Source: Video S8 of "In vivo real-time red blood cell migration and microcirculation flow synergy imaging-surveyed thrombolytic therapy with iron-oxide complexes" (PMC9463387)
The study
The authors make a clot in a leg vessel of anaesthetised ICR mice by wrapping it with filter paper soaked in 20% ferric chloride. They follow red blood cells and blood flow with label-free capillary microscopy (CM) and laser speckle imaging, in untreated mice and in mice given urokinase alone or urokinase on iron-oxide nanoparticles.

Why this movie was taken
It is one time point of the urokinase-alone series, filmed with CM 10 min after urokinase (250 u per 25 g body weight) was injected into the tail vein; the injection came 20-30 min after thrombosis was detected. There is no dye: the tissue is lit at 420 nm through crossed polarizers, and contrast comes from light absorption by red blood cells. Single grey panel. The camera is stated to run at 60 frames per second; the playback speed of this file is not stated. No clock or scale bar is seen in the two frames checked.

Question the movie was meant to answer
At this time after urokinase, is there visible red blood cell movement in the vessels, and if so, where and how fast?

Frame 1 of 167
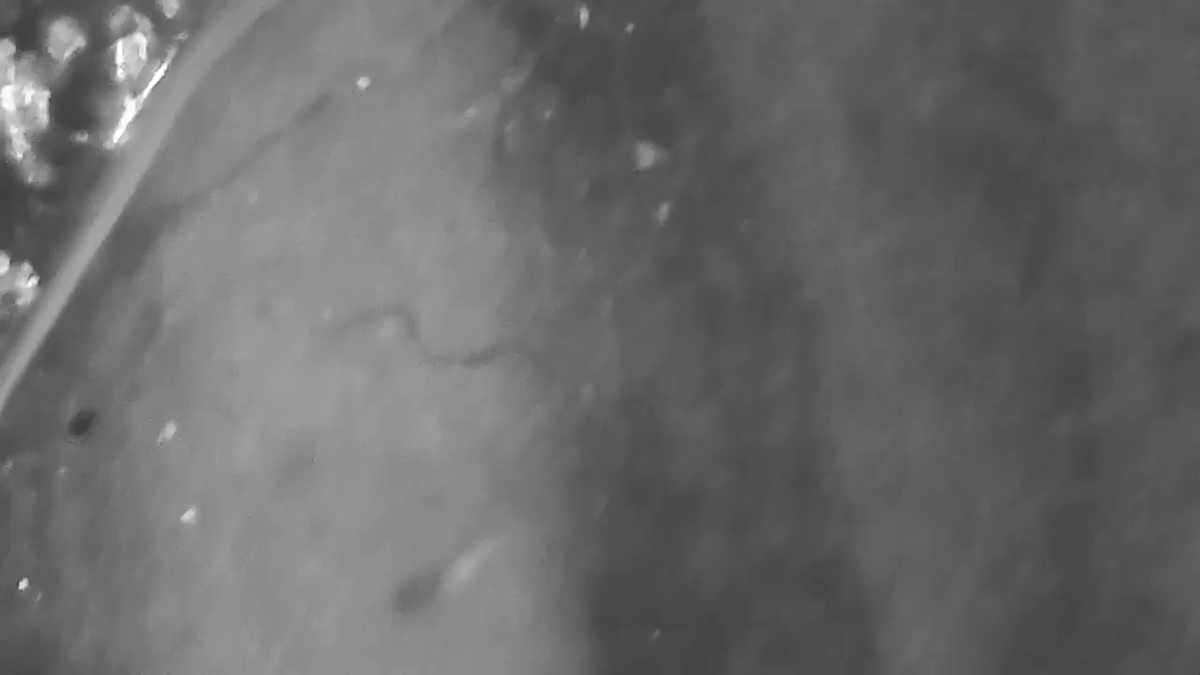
Red blood cells packed with haemoglobin, which absorbs very strongly near 420 nm, make the blood-filled parts of this mouse leg dark against paler tissue. The broad, blurred dark band running lengthwise through the middle of the field may be a large leg vessel seen through overlying tissue, but it is only weakly dark and has no sharp wall on its far side, so muscle is as plausible. Beside it, a thin winding microvessel and a straighter fine branch near the pale strand of probable connective tissue or nerve still hold enough red cells to be traced, though both fade out where they probably dive deeper or hold fewer cells.

Normally, arterial pressure drives red cells through such vessels continuously, in near single file in the narrowest. Ferric chloride is known to strip and injure the endothelium, possibly by way of red-cell lysis and haemoglobin oxidation (PMC4116643), so that platelets adhere and fibrin forms, trapping red cells and obstructing flow. Urokinase, given 10 minutes earlier, converts plasminogen to plasmin, which cuts fibrin; the movie tests whether that has yet let red cells move.

For now, the vessels contain blood, but a still frame cannot separate flowing from stagnant columns. No clot edge is distinct, and the dark band shows no resolvable cells or gaps. Moving density variations along a vessel would reveal flow; the isolated dark spots could be pooled blood or ferric residue, since ICR mice are albino and lack melanin.

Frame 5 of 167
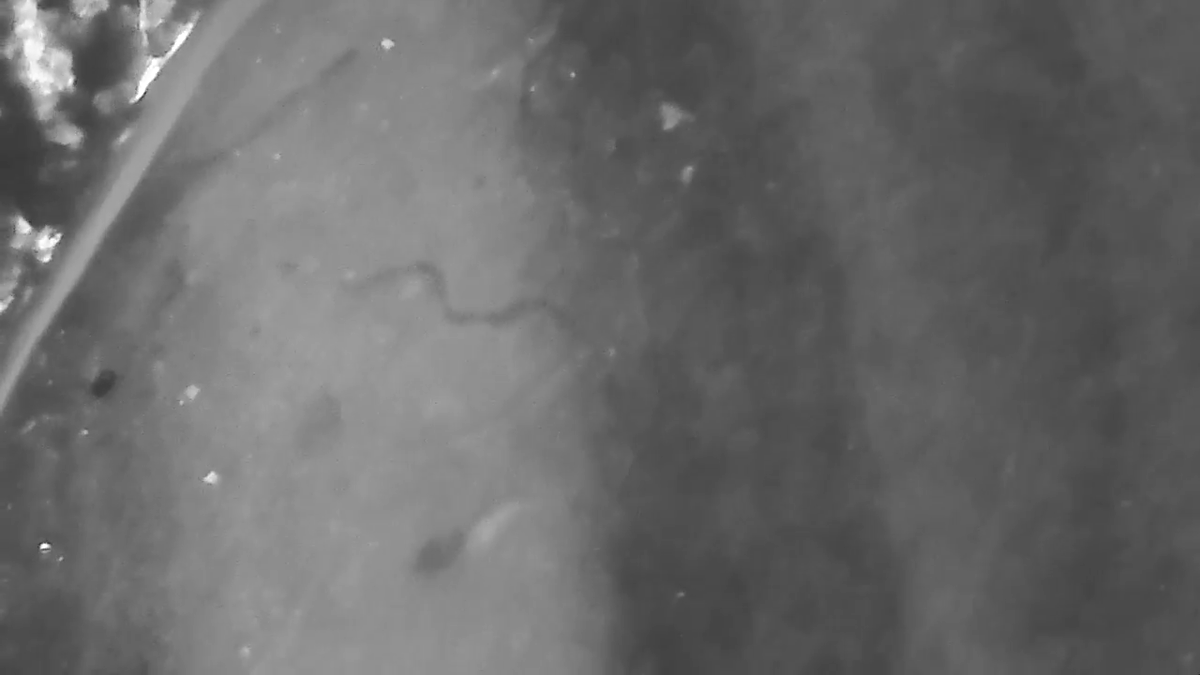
The leg tissue is being carried along fast at first and then almost stops, and this interval gives no sign of red cells moving inside its vessels. The winding microvessel, the isolated dark spots and the edge of the broad dark band all travel the same way, roughly along the pale strand. The travel does not reverse, as a breath would be expected to do, so a shift of the limb, mount or camera is likelier, although a small muscle twitch cannot be excluded over so few frames.

The tissue does not move quite as one block: the microvessel and a diffuse dark patch travel about a tenth farther than the bright surface specks and the sharp dark spot, which hints that they lie in a different layer. Measured against its own bends, the microvessel keeps its dark column, and no gap or dense cluster advances along it. Its end nearest the dark band is slightly easier to trace, most likely because the tissue has slowed and sharpened rather than because plasmin has let blood refill it. So few frames cannot exclude slow flow or an evenly packed moving column.

The dark spots travel with the tissue, so they are not being carried by blood; trapped blood or ferric residue fits them.

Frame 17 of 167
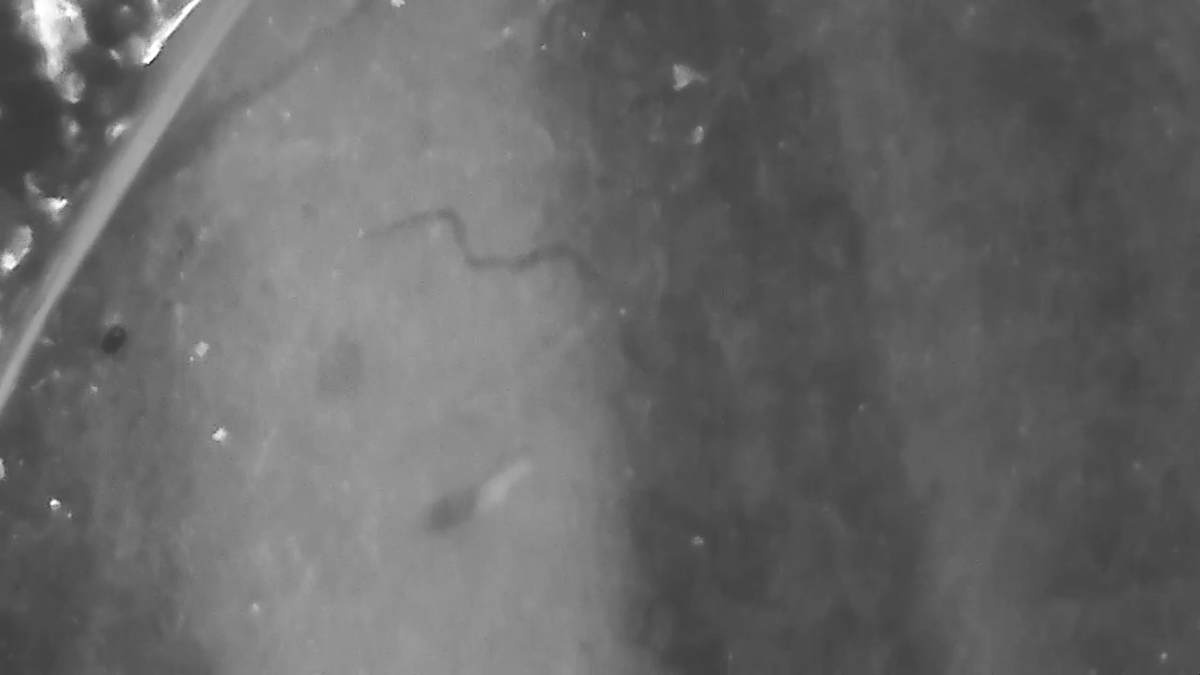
The leg tissue keeps drifting, and its layers slide over each other more clearly, while red cells show no visible transport of their own. The winding microvessel, the fine straight branch and a diffuse dark patch nearby move together, roughly a fifth farther than the bright surface specks and the most sharply outlined dark spot. The vessels therefore probably lie in a different plane from those specks, with loose connective tissue letting the planes shear, though parallax from a tilting limb could look similar. It also makes the sharp spot more likely superficial residue, whereas the diffuse patch could be blood held at vessel depth.

The drift is slow and one-way, with a brief pause, so movement or settling of the limb, mount or camera fits better than a twitch.

Relative to its own bends, the microvessel keeps a continuous dark column with no travelling gap or cluster. Stagnant blood after the clot would look like this, but so would evenly packed flow; plasmin's effect remains unproven.

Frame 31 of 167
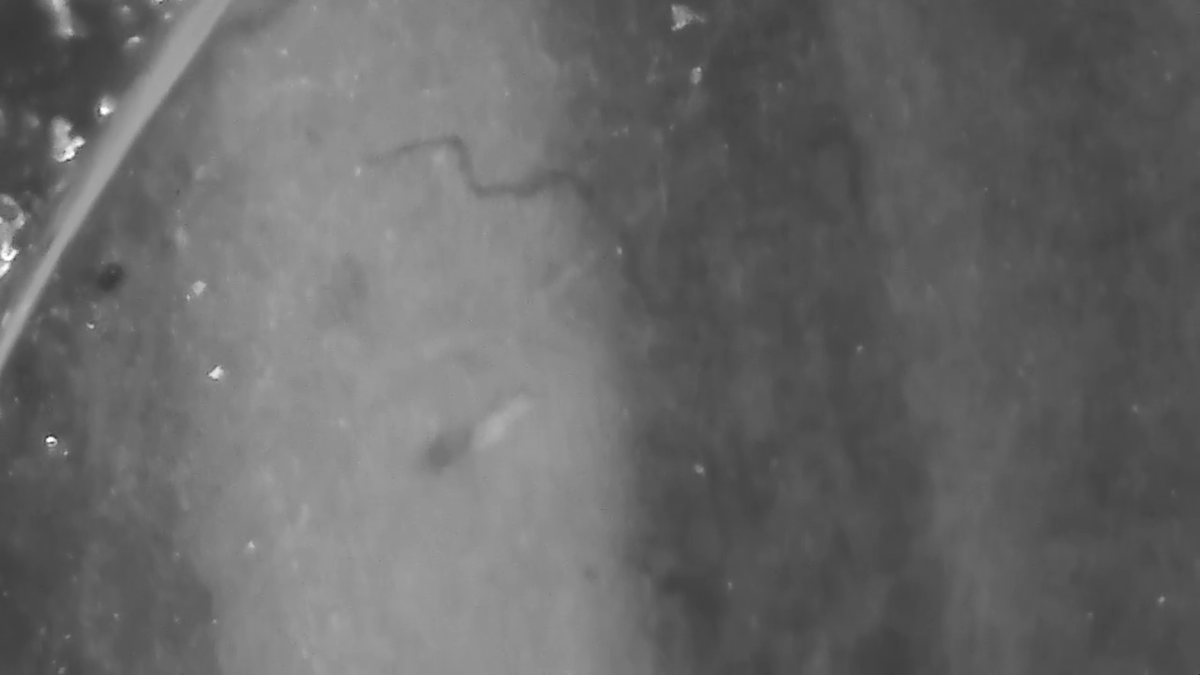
The leg goes on sliding along its length, slowing through the interval, while the blood in its microvessels shows no transport of its own. The winding microvessel and the diffuse patch again move farther than the surface specks and the sharp dark spot, supporting the layered shear described earlier.

The vessel layer is now in better focus: the microvessel's column is about a third darker against the tissue while its width is essentially unchanged, and the dark spot blurs. There is therefore no sign of vasoconstriction. The microvessel can now be followed past the edge of the broad dark band as a faint continuation, and a fine curved vessel shows better near the band's far side. Red cells probably already filled both, since faint traces were present before; sharper focus explains this, and the darker column, better than refilling after clot lysis. Depth, rather than too few cells, likely explains why that end faded.

Even with this sharper view, no gap or cluster advances between the microvessel's bends. That modestly favours stagnant or very slow blood, but fast or uniformly packed flow could still escape detection.

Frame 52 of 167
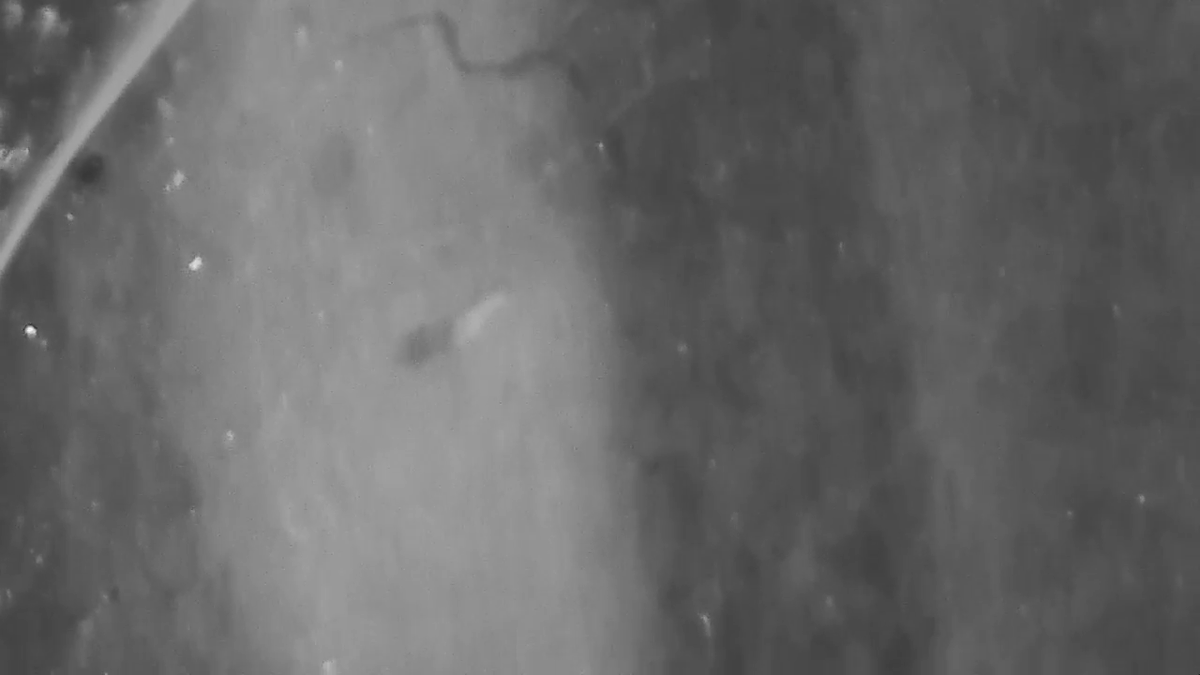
After a near stop, the leg's slide speeds up again, with a short slowing on the way, and the blood in its microvessels still shows no transport of its own. The pace is uneven but the direction never reverses, so the earlier slowing was not the limb settling to rest, and rhythmic breathing is a poor explanation; stepwise movement of the limb or camera fits better. The winding microvessel again outruns the surface specks slightly, so the layers keep shearing.

The pale strand lags clearly behind: the sharp dark spot closes in until it lies almost against it. My reading of the strand as connective tissue or nerve is weakened, since it may be a loosely attached fascial edge, or a hair or fibre resting on the leg.

The microvessel's bends keep a continuous red-cell column, with no gap or cluster advancing along it, including during the near stop, when flow would have shown best. Its continuation over the broad dark band fades, but motion and focus blur explain that better than red cells emptying out. Plasmin-driven reflow remains undemonstrated, though evenly packed flow could escape notice.

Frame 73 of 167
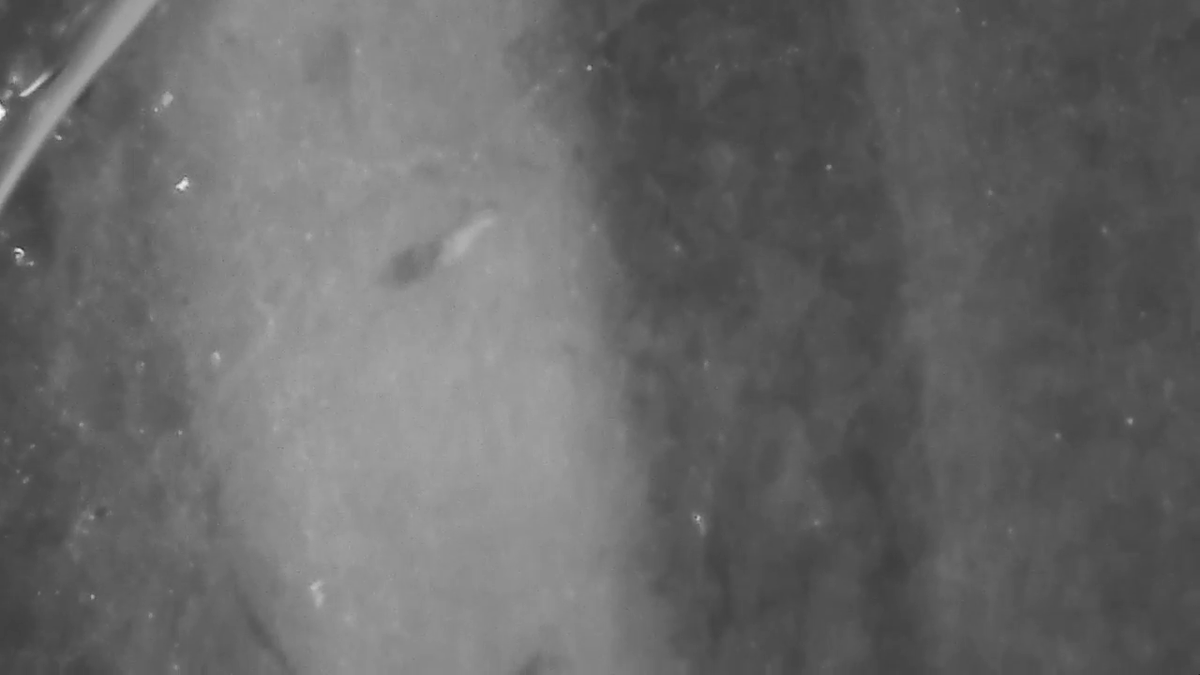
The leg slides on and then slows to a creep, carrying the winding microvessel out of view partway through, so the best place to judge red-cell flow is lost. Its column kept its shape until it left, and its disappearance is not emptying.

The diffuse patch at vessel depth again travels farther than the surface specks. The dark spot with a pale tail keeps pace with the specks, so it is probably superficial residue or a small surface defect rather than blood in a deep vessel. The other sharp dark spot passes behind the pale strand, which must therefore lie above it; this favours a hair or fibre over a nerve.

As the slide slows, fine pale threads sharpen, probably collagen of the superficial fascia. A thin curved dark line enters beside the pale tissue and may be another blood-filled vessel, though a tissue fold would look similar. No density variation travels along it, so urokinase-driven reflow remains unshown.

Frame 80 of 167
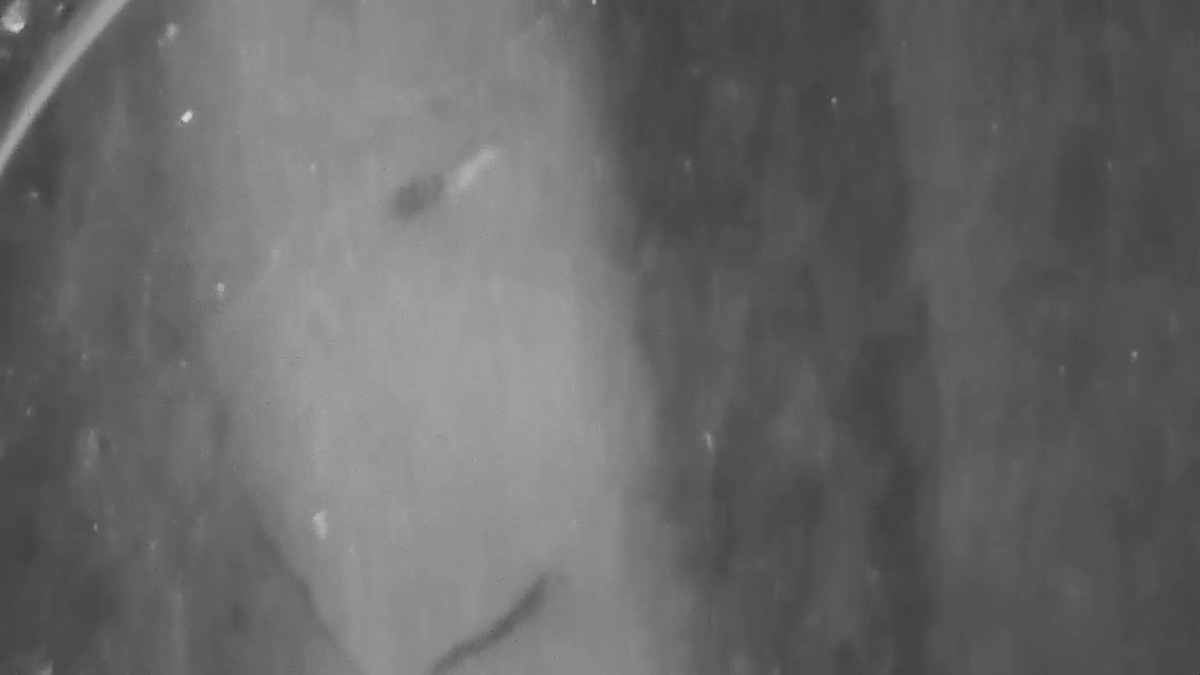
The leg resumes its slide after a near pause, bringing a probable new blood vessel into view, though its red cells show no transport of their own. The dark, slightly curved segment crosses the pale tissue obliquely. Its tip was already at the edge of view, so it is being uncovered rather than filling with blood. It appears to travel slightly farther than the surface specks, as the winding microvessel did, which suggests it lies at vessel depth. Its blunt upper end probably marks where it dives, but a clot-blocked end or a fold cannot be excluded.

Between its ends, the segment stays dark, with no gap or cluster advancing along it. Blur from the fast slide would hide fine cell movement, so this says little about urokinase's effect.

The thin dark line noted earlier now traces the border of the pale tissue as more of it enters, making a fold or fascial margin more plausible than before, though a vessel could follow that border too.

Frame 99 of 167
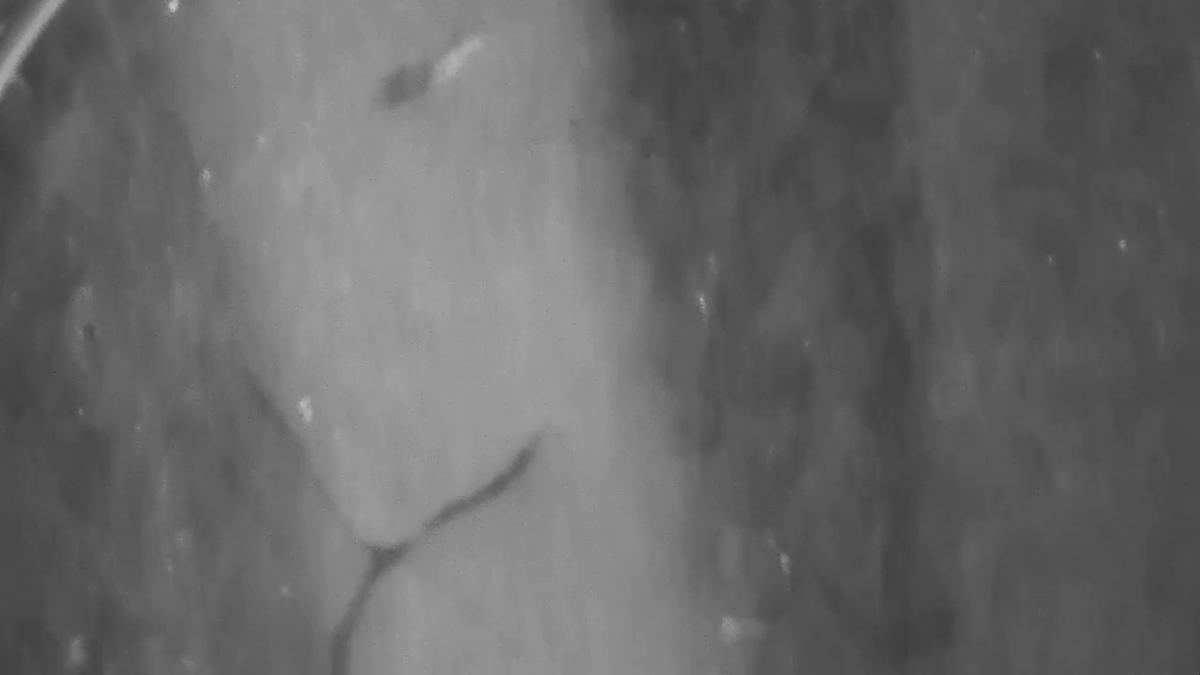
The leg uncovers a branching microvessel whose red-cell columns show no visible transport. The oblique segment and the thin line along the pale tissue's border meet at a Y-shaped junction and continue as one thicker trunk, so the border line is probably a vessel rather than the fold or fascial margin I favoured earlier. The junction and oblique segment move together, farther than the surface specks, which again fits vessel depth. A still image cannot tell whether this is a venule collecting blood or an arteriole dividing.

The slide nearly stops midway, giving the best view so far of these columns, then resumes. A paler notch beside the junction keeps its place on the oblique branch throughout, so it is not a plasma gap carried by flow; a local narrowing, a dip in depth or a break in stagnant blood could produce it. The oblique branch's far end tapers into a faint thread, making a dive or thinning likelier than a blunt clot. Urokinase-driven reflow remains unshown, although evenly packed flow is still possible.

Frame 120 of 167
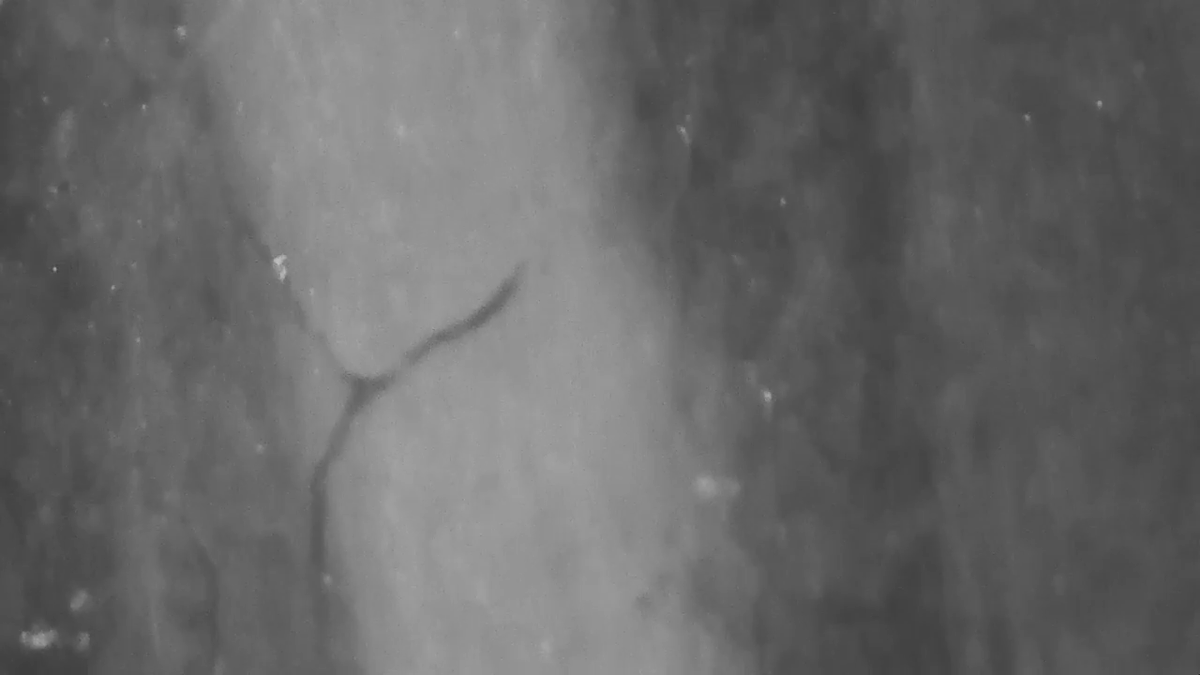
The leg keeps sliding, slowing briefly before picking up again, and exposes more of the branching microvessel, whose red cells still show no transport of their own. Its trunk bends to follow the border of the pale tissue and then fades, probably as it deepens or meets darker tissue. This stretch was uncovered by the slide, so it is not evidence of refilling.

A bright surface speck that sat beside the border branch now lies over it, the clearest sign yet that the vessel lies in a different layer. Not every speck is equally superficial, because some near the dark band keep pace with the junction.

The paler notch stays fixed beside the junction. Its borders soften during the faster sliding at the end, as the thread at the branch's far tip also fades, but the notch itself remains pale, absorbing only about a fifth to two-fifths as much as the column beyond it, so red cells are not filling it. Faint density marks creep along the trunk away from the junction, which could pass for slow flow; marks in the tissue alongside creep the same way, so they are better explained by overlying tissue lagging behind the vessel layer. Plasmin-driven reflow remains unshown, though evenly packed flow is not excluded.

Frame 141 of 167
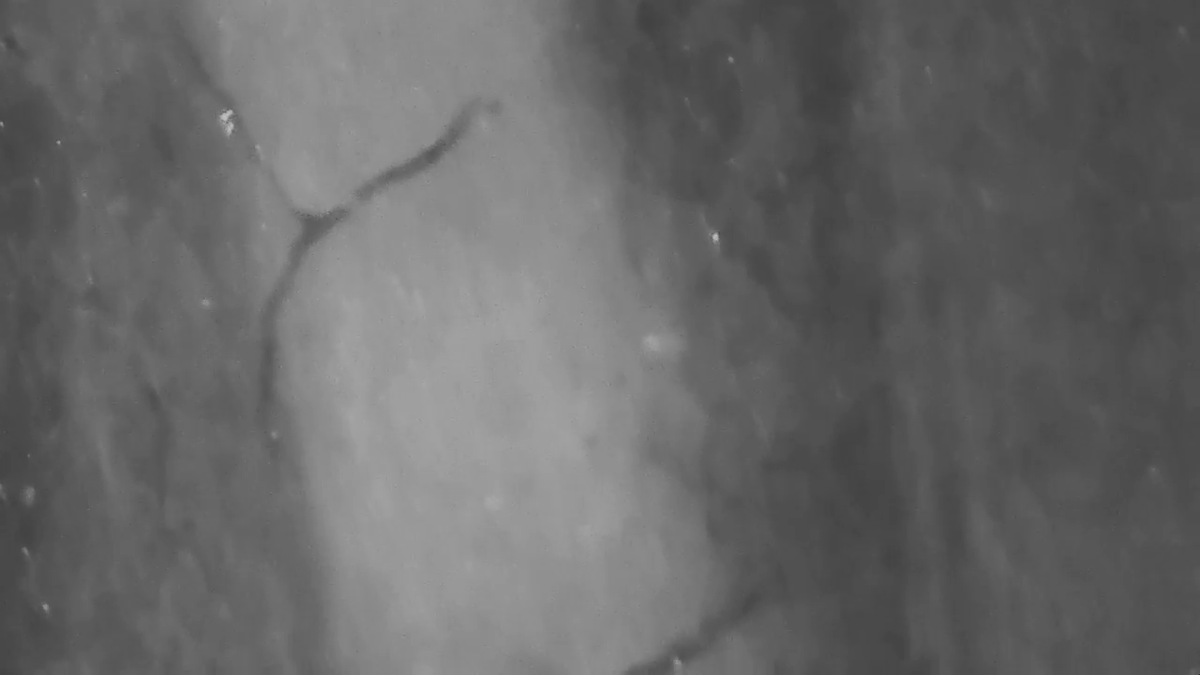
The leg's slide slows mid-interval, then quickens, and the branching microvessel's red cells still show no transport of their own. The slower stretch gives the column crisper edges: the pale notch beside the junction becomes a clear break, absorbing about a quarter as much as the column beyond it, but neither travels nor fills. This supports a real, fixed feature, such as a narrowing, a dip in depth or a gap in stagnant blood. A passing plasma gap would have moved.

Small density marks on the oblique branch and trunk shift slightly as the slide goes on, toward the junction on the branch and away from it on the trunk, as drainage into the trunk would. Marks in the tissue beside both vessels shift comparably, and the junction again moves farther than the surface specks, so shear between layers explains them better than red-cell flow.

The oblique branch's tip now resolves into a small, faint hook, so the vessel probably turns and dives there, further weakening a blunt clot end.

Late on, another dark oblique segment enters, running across the pale tissue's edge into the dark band. It is probably a blood-filled vessel, perhaps a branch joining the large one, and it is uncovered rather than refilled. Urokinase-driven reflow remains unshown, though evenly packed flow could still be missed.

